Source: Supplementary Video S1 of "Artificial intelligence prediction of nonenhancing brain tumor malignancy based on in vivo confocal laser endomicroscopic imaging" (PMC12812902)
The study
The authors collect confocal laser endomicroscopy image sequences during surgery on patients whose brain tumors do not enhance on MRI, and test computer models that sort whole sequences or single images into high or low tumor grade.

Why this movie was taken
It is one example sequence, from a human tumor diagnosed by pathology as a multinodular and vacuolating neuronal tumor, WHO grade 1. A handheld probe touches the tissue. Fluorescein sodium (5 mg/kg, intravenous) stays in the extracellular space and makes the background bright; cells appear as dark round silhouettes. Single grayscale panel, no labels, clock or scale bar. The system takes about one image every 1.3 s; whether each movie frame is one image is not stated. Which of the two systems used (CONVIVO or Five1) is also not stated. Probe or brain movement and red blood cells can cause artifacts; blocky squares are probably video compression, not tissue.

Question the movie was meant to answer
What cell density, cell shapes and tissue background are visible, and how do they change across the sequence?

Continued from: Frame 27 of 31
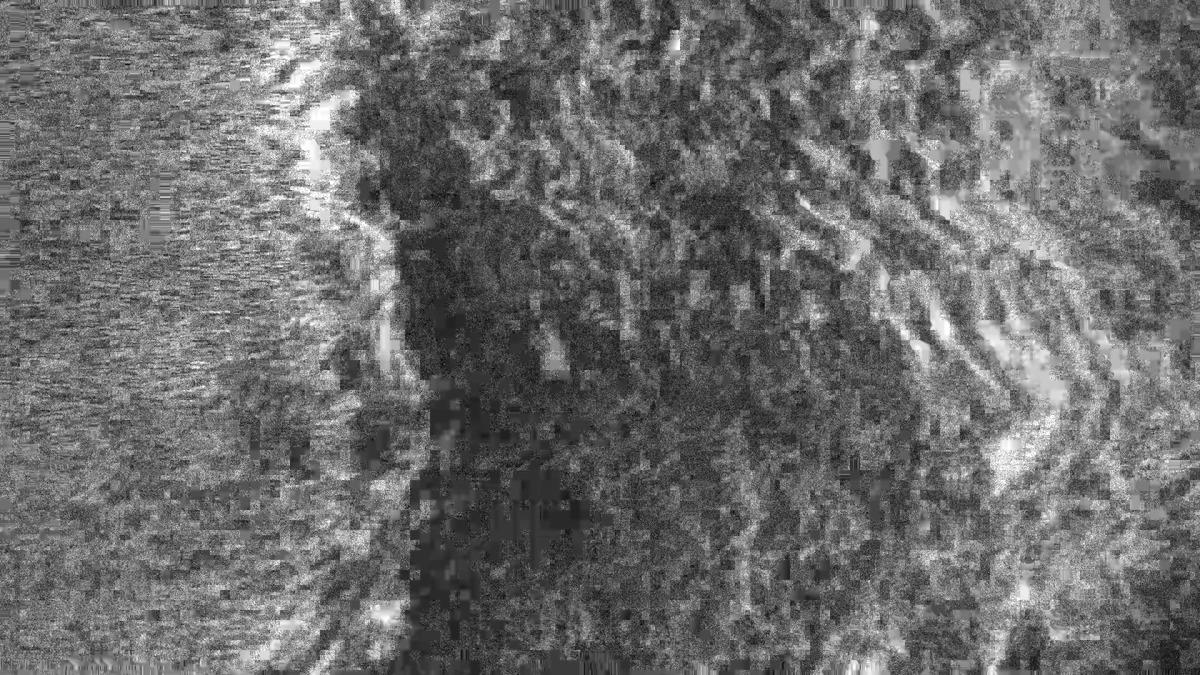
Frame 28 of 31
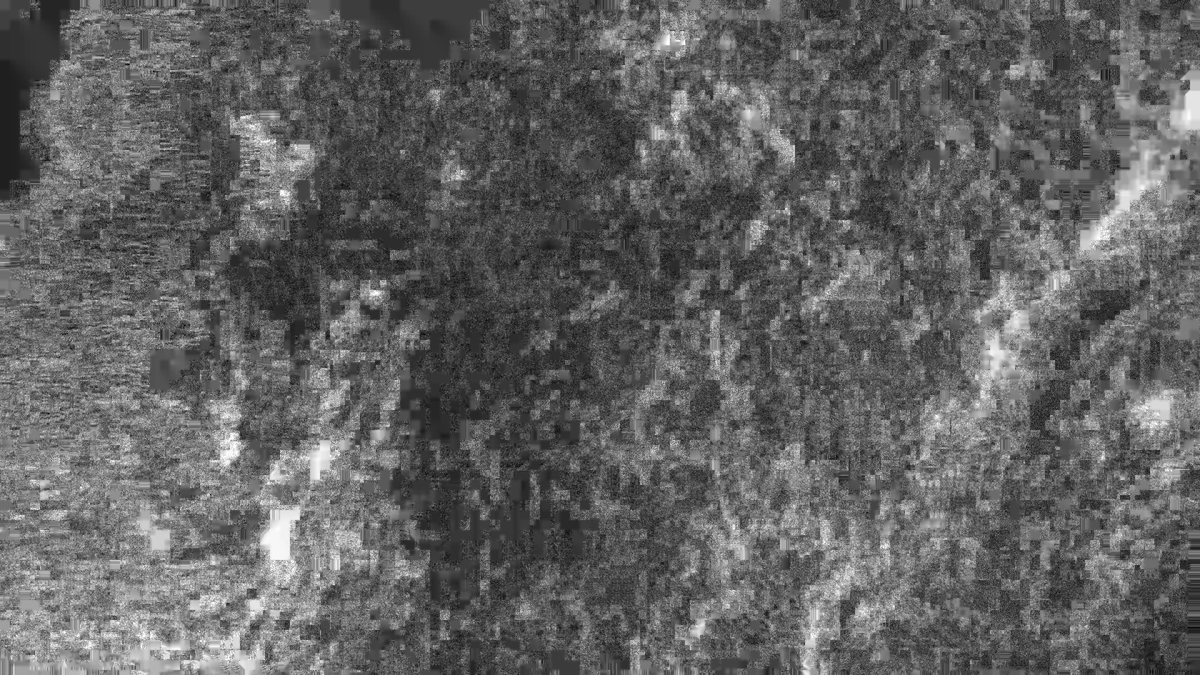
The tumor tissue can no longer be followed reliably at its border with the fluid. The dye-rich margin no longer forms one continuous line and is broken into patches, with dim material between them and two bright limbs lower down. A ragged tissue surface could look like this, but compression blocks now cut across the whole scene and could fragment an intact edge too, so neither a cut surface nor a vessel wall is favored.

Fine streaks along the scan lines persist in the fluid while the tissue beside it lacks them, again fitting suspended red cells moving independently. Flow speed and direction still cannot be read.

Deeper in the tissue, the nested chevrons have given way to blurred mesh and a broad dye-rich strand slanting the other way, which may be a change in slide direction or a processing effect. No cell outlines are reliable. The featureless dark patch at the upper corner lies where the opening image was also dark, so it may not be newly lost signal, and it does not show cell-free tissue. Cellularity cannot be judged.

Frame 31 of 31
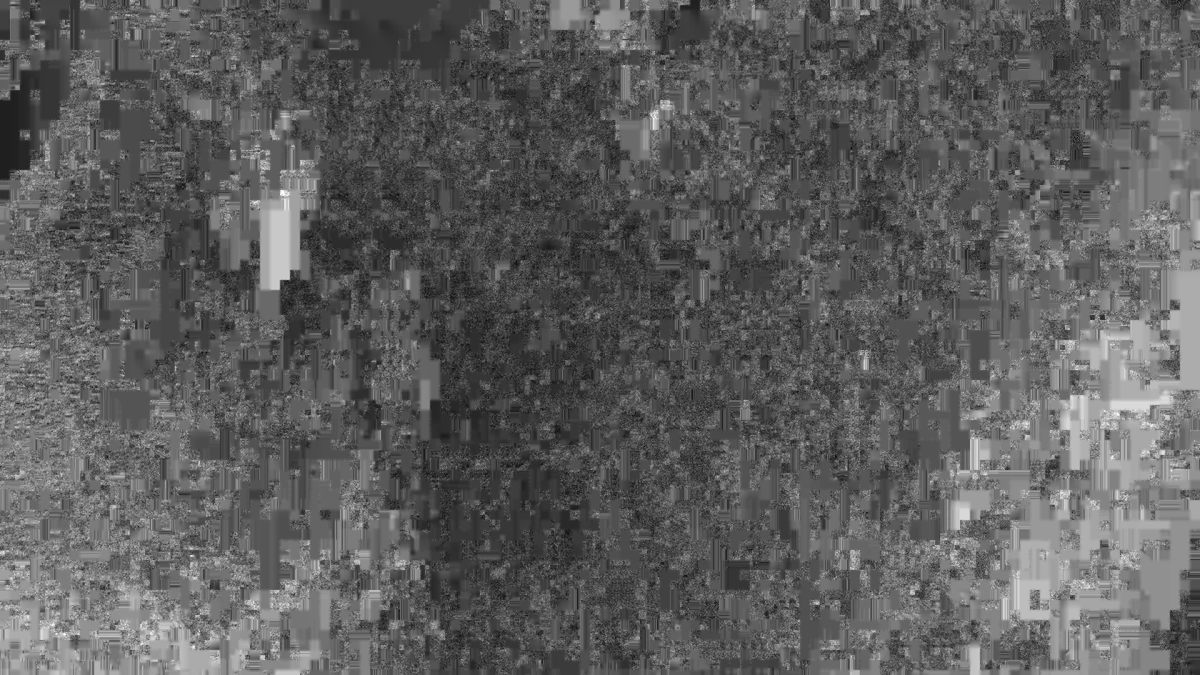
The tumor's cells can no longer be read, and nothing here shows that they changed. The broad dye-rich strand fades and a brighter area builds up stepwise at that far side, but the picture is settling into the layout of the opening image, with more than half of it no longer changing between frames. The oligodendroglioma sequence from the same study ends in the same way, in blocks that come to resemble its own first image. The late brightening is therefore almost certainly made by video processing, and dye leakage cannot be inferred.

The margin has dissolved into isolated patches, and the fluid's streaks fade largely in place, so this ending says nothing about flow slowing. The evidence for independently moving blood rests on the earlier, clean views of the streaked fluid.

Across the sequence, one field is seen in two main appearances: fibrillar, dye-filled matrix, and a layer of compact round-to-oval bodies, many of red-cell size. Neither shows a solid cell sheet. That fits the grade 1 diagnosis without proving it; the apparent changes in density came mainly from focal layer, contact and motion.

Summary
Living tumor tissue is seen through fluorescein, which fills the spaces between cells while intact membranes largely exclude it, leaving cells dark. The movie has no clock, and frames may not match the 1.3 s scans, so times are frame numbers.

From frame 1 to frame 23 the probe images essentially one field in two alternating appearances. In frames 1–8 and 15–21, fibrillar, dye-filled mesh dominates, with a beaded strand, a large dark patch and, from frame 8, a bright dye-rich region. Briefly in frames 2 and 8, then in frames 9–14 and again by 23, another focal layer shows compact round bodies. Typically about 8 µm across if the field is 475 µm wide (PMC6616132), they match bodies loose in fluid, so many are probably red cells. Contact or focus is lost in frame 11, and shear hides the tissue in frame 22. Streaked fluid, probably moving blood, borders the tissue from frame 1 and is clearest in frames 9, 22 and 26. Frames 28–31 decay into compression blocks that drift back to frame 1's layout.

No growth, death or migration of cells was visible.

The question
The movie answers partly. The tissue layer, best read in frames 16–20, shows moderate, patchy round-to-oval bodies in mesh, with no solid sheet. The more crowded bodies of frames 9–14 and 23 are easy to see but probably include many red cells, so they overstate tumor cellularity. Spindles and chevrons in frames 11, 16 and 22 are mainly motion. The background is dye-filled mesh with strands, bright pools and dim areas.

Apparent density changes reflect focal layer, contact and motion more than new tissue. Without a confirmed scale or cell markers, neurons, glia, trapped red cells and vacuoles cannot be separated reliably. The appearance fits grade 1 but does not establish it. Frames 27–31 do not answer the question.

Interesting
1. The most cell-rich layer may be blood rather than tumor. Its bodies match those loose in fluid in size, some have pale centers, and many form clumps; many small outlines of this kind proved to be red cells in a rodent glioma (PMC6616132). Confidence is moderate for many red cells, low for any single body. Rinsing the surface and repeating a depth stack at steady pressure, then a nuclear stain on the marked site, would test this.

2. Rounded compartments with thin dye-filled borders appear in the dim zone (frames 10, 15 and 20). They could be vacuoles, known in this tumor, or cell bodies. Confidence is low. Matched biopsy with HuC/HuD, which labels the vacuolated cells (PMC3899932), a nuclear stain and electron microscopy could distinguish them.

3. Fluid beside the tissue breaks into scan-line streaks while tissue in the same lines does not (frames 1–9, 12, 22 and 26), and in frame 9 streaking increases from the edge inward. Red cells probably move independently there. Vessels in the study's oligodendroglioma movie show the same streaks inside crisp walls, which are not clear here, so surface blood or a groove remains possible. Confidence is moderate to high for independent motion, low for a vessel. Repeated line scans with the probe fixed, before and after rinsing, would measure flow.

